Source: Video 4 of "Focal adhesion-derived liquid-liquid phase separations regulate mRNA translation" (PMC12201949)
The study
The authors express fluorescently tagged focal adhesion proteins in cultured cells on fibronectin, follow them by live imaging, and ask whether the adhesion protein p130Cas undergoes liquid-liquid phase separation and what this might do in the cell.

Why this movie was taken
It follows p130Cas together with a second focal adhesion protein, paxillin, in the same live cell. The cell is co-transfected with EGFP-p130Cas (green) and tagRFP-paxillin (red); overlap appears yellow to orange. No drug treatment is stated. The caption does not name the cell line; NIH3T3 mouse fibroblasts are likely, as in the paper's Videos 1 to 3. Imaging was by spinning disk confocal; unless otherwise noted, cells were plated about 6 h on fibronectin-coated glass. Single merged panel, one time point every 2 min, printed clock 0 to 54 min. The file has repeated frames. Scale bar 10 µm.

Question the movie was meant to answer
Where are p130Cas and paxillin over time, in focal adhesions and elsewhere in the cell, and do the two signals behave alike or differently?

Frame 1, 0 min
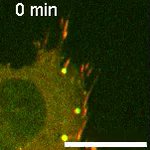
This fibroblast-like cell grips fibronectin through integrins, whose cytoplasmic tails assemble focal adhesions. Paxillin and p130Cas are adaptors there: they exchange with a cytosolic pool and, when phosphorylated by FAK and Src, recruit partners such as Crk to guide adhesion turnover and migration. In vitro, phosphorylated p130Cas with its partners, and FAK with paxillin, condense into droplets, and together they form one mixed class (PMC8791637). The movie asks whether p130Cas does so in a cell and whether paxillin accompanies it.

At the start, the cell holds both proteins in three places. Elongated adhesions, up to about 2.5 µm long, line the cell's edge and protruding tips; they carry both markers, with paxillin dominating the merged signal. A diffuse pool fills the cytoplasm, while the nucleus is dimmer and retains relatively more p130Cas signal. Three compact, round bodies, roughly 0.7 to 0.8 µm across, also sit in the cytoplasm, strongly enriched in p130Cas and containing paxillin. One abuts the inner end of an adhesion, hinting at a link, though one frame cannot show that it arose there. In another, the two signals are offset, perhaps because it moved between exposures.

Their roundness fits condensates, but vesicles or overexpression aggregates remain possible; fusion, shape relaxation or dissolution would help to distinguish them.

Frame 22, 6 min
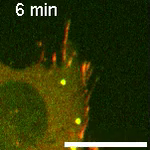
The cell is pulling in its upper protrusion while strengthening its grip around it, probably through actomyosin contraction. The broad cytoplasmic lobe draws back about 2 µm, yet the outermost adhesion stays put. New paxillin-rich adhesion material assembles inward of it by 4 min, and by 6 min the two form a nearly continuous streak about 5 µm long. A faint veil of lamella, probably actin-driven, starts beside that streak by 6 min, so renewed protrusion begins next to the retraction. The neighbouring cluster brightens and lengthens inward, as expected if tension recruits more adaptor protein.

The body that touched an adhesion separates and travels about 1.4 µm inward, while that adhesion persists. Contact is therefore not permanent, though birth at the adhesion remains unseen. A second body moves about 1.3 µm the same way along the side edge, but the third first moves inward and then swings about 0.9 µm across toward that edge by 6 min. Cytoplasmic flow could carry the first two; the third suggests that something more local, such as motor transport, also acts. p130Cas and paxillin travel together in them. The earlier offset disappears by 2 min, consistent with motion between exposures. The bodies stay round without visible fusion or dissolution, so liquidity remains untested.

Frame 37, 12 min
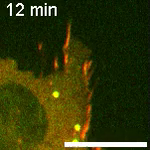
The two lower p130Cas bodies meet and part, the first behaviour here that could bear on liquidity. Moving in opposite directions, they converge by 8 min; at 10 min a single larger, brighter, slightly elongated body lies midway between them, and by 12 min there are two again, about 1.7 µm apart. This could be brief fusion and fission, or close contact or overlap without mixing, which 2-min sampling cannot separate; nor can we tell which body left on which side. Both markers stay together throughout. Their opposing paths again argue against one shared flow, though the upper body still drifts about 1.7 µm inward.

Meanwhile the cell keeps protruding beside the long adhesion: the thin lamella, probably actin-driven, spreads across to the neighbouring cluster, and two small adhesions at its base fade as it advances. Beside it the margin keeps retracting, leaving adhesions stranded outside the bulk cytoplasm. Lower side adhesions thicken into a paxillin-rich band, suggesting sustained tension. The nuclear edge has shifted about 1 µm inward from the upper margin since the start, so the retraction may involve the whole cell body and not only its rim. No body visibly arises from adhesions that disassemble.

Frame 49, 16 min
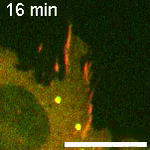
The cell is redistributing its edge: it retracts between its upper adhesions and sends out new protrusions elsewhere. Cytoplasm withdraws about 1 µm around the long adhesion, a notch cuts into the thin lamella beside it, and by 16 min a fresh lamella spreads about 2 µm past the lower side adhesions. The far upper margin also advances. Stranded adhesions keep their paxillin signal, probably held by thin membrane strands too faint to see. The long adhesion's inner half fills in, consistent with continued pull, whereas the side band thins where the new lamella passes it, perhaps through turnover.

The p130Cas bodies outlast this remodelling and still carry paxillin. The upper one moves another 0.7 µm inward as the nearby margin retreats, while the one beside the side band barely moves, so their motion is local. Its former partner leaves the field, which is not dissolution. After their encounter the remaining body looks round and undiminished, which favours contact over lasting fusion but does not settle whether they mixed.

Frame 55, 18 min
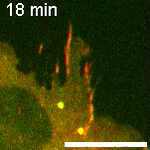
The cell is switching its protrusive effort to its lower side. At 16 min the lamella there showed as two separate bumps; by 18 min they have joined into one sheet that pushes about 1.5 to 2 µm outward and reaches about 6 µm beyond the side adhesions. Branched actin assembly probably drives it, filling the bay between the bumps. Cytoplasm between the upper adhesions withdraws roughly another 0.5 µm. The side band strengthens above the new lamella, gaining both paxillin and p130Cas signal, as expected if contraction loads it, but stays thin where the lamella has passed. A small paxillin-rich patch at the tip of the upper lamella may be a nascent adhesion.

Both p130Cas bodies move about 0.6 to 0.7 µm in nearly the same direction, toward the new lamella. The nucleus edges that way too, continuing a slow drift seen since the start, while the long adhesion stays fixed. This suggests the cell body and its cytoplasm are moving toward the protrusion, so shared flow regains support for this interval. The lower body now touches the side band, yet stays compact and does not visibly spread into it; arriving from the cytoplasm, it shows that contact with an adhesion need not mean birth there.

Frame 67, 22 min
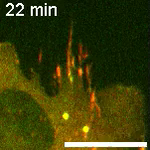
The cell is shifting its protrusion to its lower side. That lamella, probably actin-driven, advances about 4 µm in 4 min while the upper lamella collapses to near the inner end of the long adhesion. Paxillin-rich adhesions are left where the upper lamella stood; the patch at its tip was therefore probably nascent adhesion, and retraction may have loaded and elongated it. As the new lamella passes, the side band thins from its base and a branch splays outward, supporting turnover as the old edge becomes interior.

The p130Cas bodies stay compact and co-labelled. The lower moves about 0.7 µm outward, mostly by 20 min, and persists although the band beside it fades, so it does not depend on that stretch of adhesion. The upper moves about 1.5 µm, mainly inward, so shared flow again cannot explain both paths. A small, elongated p130Cas-rich spot appears at the long adhesion's inner end. It could be a forming condensate, though motion between exposures could also separate the markers, and it must round up or detach to support that reading.

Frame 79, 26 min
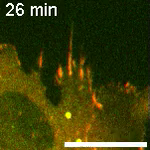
The cell is anchoring its lower lamella while its older side adhesions break up. The lamella's upper margin reaches its farthest point at 24 min and slips back about 0.4 to 0.9 µm by 26 min, while its side spreads to the field edge and its interior dims, probably by flattening. As the margin slips, paxillin-rich puncta dot it where only faint spots stood at 24 min, consistent with nascent adhesions assembling within minutes as protrusion stalls. The far upper margin, also no longer advancing, gains a similar row. The side band fragments, and its splayed branch shortens into a bright knob, probably through disassembly and pulling. The notch near the nucleus deepens about 1 µm, while cytoplasm reaches back toward a stranded adhesion, which brightens and lengthens, supporting a retained membrane link.

The lower p130Cas body leaves the band and moves at least 1.5 µm inward, while the upper shifts little. It departs compact and co-labelled, so docking was reversible. The p130Cas-rich spot on the long adhesion is gone by 24 min without visible rounding or detachment, so it gives no support for condensate birth there; dissolution or motion between exposures could explain it.

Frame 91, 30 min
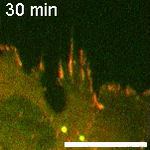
The cell is consolidating its new lower edge while contracting behind its old one. The lamella's upper margin makes no net advance, and its scattered puncta become a row of paxillin-rich patches by 28 min that enlarge by 30 min; nascent adhesions are probably being reinforced under load. The row on the far upper margin grows too, so the cell is anchoring two resting edges at once. Behind the lamella, the side band fades to a faint streak, consistent with continued turnover, though its knob persists. The notch deepens another 0.9 µm. The long adhesion loses signal from its outer tip, while its neighbour gains paxillin outward, so nearby adhesions remodel independently.

The upper p130Cas body moves about 1.6 µm inward by 28 min, alongside the deepening notch, then nearly stops; the lower shifts about 0.5 µm the other way and also settles. The burst and pause suggest local contraction or intermittent transport rather than steady flow. They draw to about 2.4 µm apart without touching, and neither is visibly depleted as the lamella's adhesions grow. Both stay round and co-labelled, adding no new test of liquidity.

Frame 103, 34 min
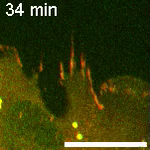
The cell is pushing its lower lamella forward again, so the halt at 30 min was a pause, not lasting consolidation. Over much of its width the margin advances 1 to 2 µm beyond the paxillin-rich row, leaving a dim front without bright adhesions. The row rearranges behind it: one patch is bright at 32 min but nearly gone by 34, while another breaks into a new cluster. Probably only some nascent adhesions mature under load. The side band's faint streak vanishes, while the knob joins a straighter, thinner adhesion, perhaps drawn taut. The notch widens and the upper adhesions narrow and dim, suggesting turnover, though bleaching could contribute. On the far upper side the cytoplasm thins behind its row of adhesions, the start of withdrawal there while the lower side advances.

The upper p130Cas body jumps about 1.3 µm toward the lower by 32 min, then nearly stops, again favouring intermittent motion. The pair now sit about 1.5 µm apart, unfused. Another co-labelled body appears at the field edge beside the nuclear region by 34 min; it probably moved into view, so birth cannot be inferred.

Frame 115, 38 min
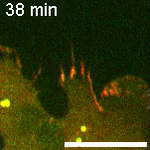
The upper and lower p130Cas bodies meet and part, as the lower one did earlier with another partner, and this time they stay resolved. At 36 min they touch at about 0.75 µm between centres, each still round; by 38 min they are about 1.5 µm apart, compact and co-labelled. This favours contact without lasting fusion for the earlier encounter too. It does not exclude liquidity: in this study's Video 2, two p130Cas droplets touch on and off for about 14 min before they merge, so contact of under 4 min may be too short. The larger body beside the nuclear region moves into view, bilobed at 38 min, perhaps two bodies touching or merging.

The cell meanwhile reinforces its lower lamella selectively: the paxillin-rich cluster brightens while weaker patches farther along fade and the margin nearly stalls. On the far upper side, cytoplasm keeps drawing away behind its adhesion row. The remaining upper adhesions shift inward; the long one loses outer signal but brightens at its inner end, consistent with sliding under tension. That local gain argues against bleaching alone. The stranded adhesion dims and tilts toward the cell, probably as its membrane link is pulled.

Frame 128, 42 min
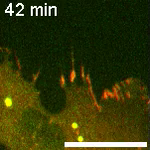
The cell is re-anchoring its stalled lower lamella. Paxillin-rich puncta appear along the margin by 40 min and become brighter, short streaks by 42 min, while the margin slips back roughly 0.2 to 0.7 µm. Nascent adhesions are probably assembling and aligning under retrograde actin pull; their p130Cas signal is weak for the paxillin they carry. The upper adhesions slide inward about 0.4 to 0.5 µm as cytoplasm behind them withdraws. On the far upper side the cytoplasm has now drawn back over 2 µm since 32 min, stranding a fading adhesion row. In contrast, the notch near the nucleus begins to refill, its base advancing about 0.6 µm, so the edge is locally controlled.

The bilobed p130Cas body becomes one compact body by 40 min. It is about 1.4 times as large as either lobe was and about a fifth smaller than the pair, as expected if two drops merged, so loss of one lobe from view explains it poorly. Yet by 42 min it is slightly elongated along a different axis, so a rotating pair or rigid aggregate remains possible. The other two bodies stay round, co-labelled and 1.5 to 2 µm apart. The upper moves about 1.3 µm toward the nucleus after 40 min while the lower hardly shifts, again favouring intermittent, independent motion.

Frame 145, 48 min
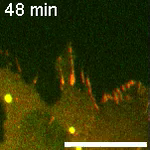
The cell is protruding from its upper side again, reusing the membrane link its earlier retraction left behind. By 46 min a faint veil, probably actin-driven lamella, spreads ahead of the two upper adhesions. By 48 min paxillin-rich patches mark its tips about 2 µm farther out, and the faint outer thread of the long adhesion has become a paxillin-bearing streak about 5 µm long. In other fibroblasts, filopodial adhesions likewise elongate when a lamellipodium overruns them (PMC4167701). This regain supports adhesion rebuilding and further weakens bleaching as the main cause of earlier dimming. The notch refills by about another 1 µm. The lower lamella slips back slightly, gathering its puncta into a row along the margin as its older cluster thins.

The nucleus has kept moving slowly toward the lower lamella, its upper edge now about 3.4 µm from its starting place, while a cell-free gap shows along its far flank, perhaps the trailing edge. The cell body is therefore following its lower protrusion.

The formerly bilobed p130Cas body stays single, only slightly elongated, which favours fusion, although a pair turned end-on remains possible. The smaller upper body moves about 1 µm toward its neighbour by 44 min without fusing, pauses, then shifts sideways about 1.3 µm after 46 min. That neighbour is partly hidden by the scale bar, so its apparent loss is not dissolution.

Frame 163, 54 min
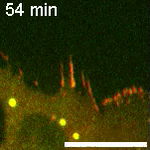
The cell is abandoning its brief upper protrusion and closing the notch beside it. Most of the veil is gone by 50 min, and the long adhesion loses about 1.5 µm of outer paxillin signal while its inner end slides slightly inward, so the veil's contacts were not stabilised. The notch refills by another 1.3 µm, slowing as it goes, and a small paxillin-rich patch appears at its rim. The lower margin slips back about 0.6 µm as its puncta form a compact row, consistent with contraction against nascent adhesions.

The lower p130Cas body emerges from behind the scale bar, compact and co-labelled, confirming that it had not dissolved. The smaller upper one moves about 1 µm by 50 min, reverses slightly, then advances again, unlike steady flow. The formerly bilobed body has stayed single for 14 min, now no more elongated than the small ones, while shifting 0.7 µm, which makes an end-on pair less likely and favours fusion.

Over the movie, both proteins share adhesions and bodies. Adhesions carry relatively more paxillin and turn over with the edge, whereas the bodies concentrate both proteins and persist. The nucleus ends nearly 4 µm from where its upper edge began, toward the lower lamella, so the cell body has moved with that protrusion.

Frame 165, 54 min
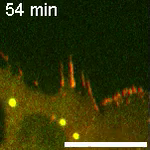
The cell shows no further biological change here: the clock still reads 54 min, and the adhesions, margins and p130Cas bodies are all unchanged. This is the same time point repeated, so it says nothing about whether the bodies or adhesions are stable beyond 54 min.

The bodies appear near saturation in both markers, so they are strongly enriched in p130Cas and paxillin together, and the merged image cannot give their ratio. Movement as compact, roughly round units fits condensates, with one probable fusion in support, but the movie alone does not prove they are liquid or show where they form.

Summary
Integrin-based focal adhesions anchor this fibroblast-like cell to fibronectin, while paxillin and p130Cas act as adaptors shared between adhesions, cytosol and compact cytoplasmic bodies. From 0 to 16 min, the cell withdraws its upper cytoplasm by several micrometres, and a paxillin-rich adhesion there lengthens, probably under actomyosin tension. From 14 to 24 min, it spreads a lower lamella, and the older side adhesions fragment as it passes. Nascent adhesions dot this lamella by 26 min, as its margin slips back; some fade, others strengthen, and by 54 min they form a row. The far upper margin advances from 12 to 22 min, gains adhesions, then withdraws from about 34 min and strands them. A brief upper protrusion at 46 to 48 min is mostly withdrawn by 50 min. The nucleus meanwhile moves nearly 4 µm toward the lower lamella, so the cell body follows that protrusion. Through all this, the p130Cas bodies that can be followed persist, carry paxillin and move in bursts. Two pairs meet and part, at 8 to 12 and at 34 to 38 min. A larger bilobed body at 38 min is single from 40 to 54 min, probably through fusion.

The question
The movie answers this partly. Both proteins occupy adhesions, a diffuse cytoplasmic pool and round bodies, as 0, 16 and 54 min show. They travel together in the bodies, and neither visibly leaves them. They differ in balance: adhesions carry less p130Cas relative to paxillin than the cytosol does, and the nucleus retains relatively more. In the lamella's adhesions the relative p130Cas signal falls by about a third between 22 to 34 and 42 to 54 min, while the upper adhesions hold steady, so bleaching alone cannot explain it. Elsewhere, in epithelial cells, p130Cas clusters precede core adhesion proteins and decline as they arrive, though fibroblasts may recruit p130Cas and paxillin together (PMC10435235). Saturation prevents measuring ratios in the bodies. Bodies touch adhesions and leave (0 to 6, 18 to 26 min), but none is seen forming there. Roundness and one probable fusion fit condensates without proving liquidity.

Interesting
First, small bodies touch without lasting fusion, while the larger bilobed one probably merges. In this study's Video 2, two p130Cas droplets touch on and off for about 14 min, then merge and round up within about a minute, so slow coalescence could explain both outcomes; a surface barrier or separation in depth could too. I am fairly sure the later small pair stays separate, less sure that the other fused. Fast three-dimensional imaging and photobleaching half a body would test mixing and fluidity.

Second, bodies move in bursts of about 1 to 1.6 µm per 2 min, then pause, often independently of each other and unlike the nucleus's slow, steadier drift. They may be tethered to cytoskeleton or transported along it. I am confident of the uneven motion, not the mechanism. Imaging actin and microtubules, with acute nocodazole or myosin inhibition, would separate these possibilities.

Third, stranded adhesions keep paxillin outside visible cytoplasm, and the later veil returns along the long adhesion's faint thread (42 to 48 min). Retained membrane links could guide renewed protrusion; one event makes this tentative. A membrane marker and laser cutting of the thread would test it.

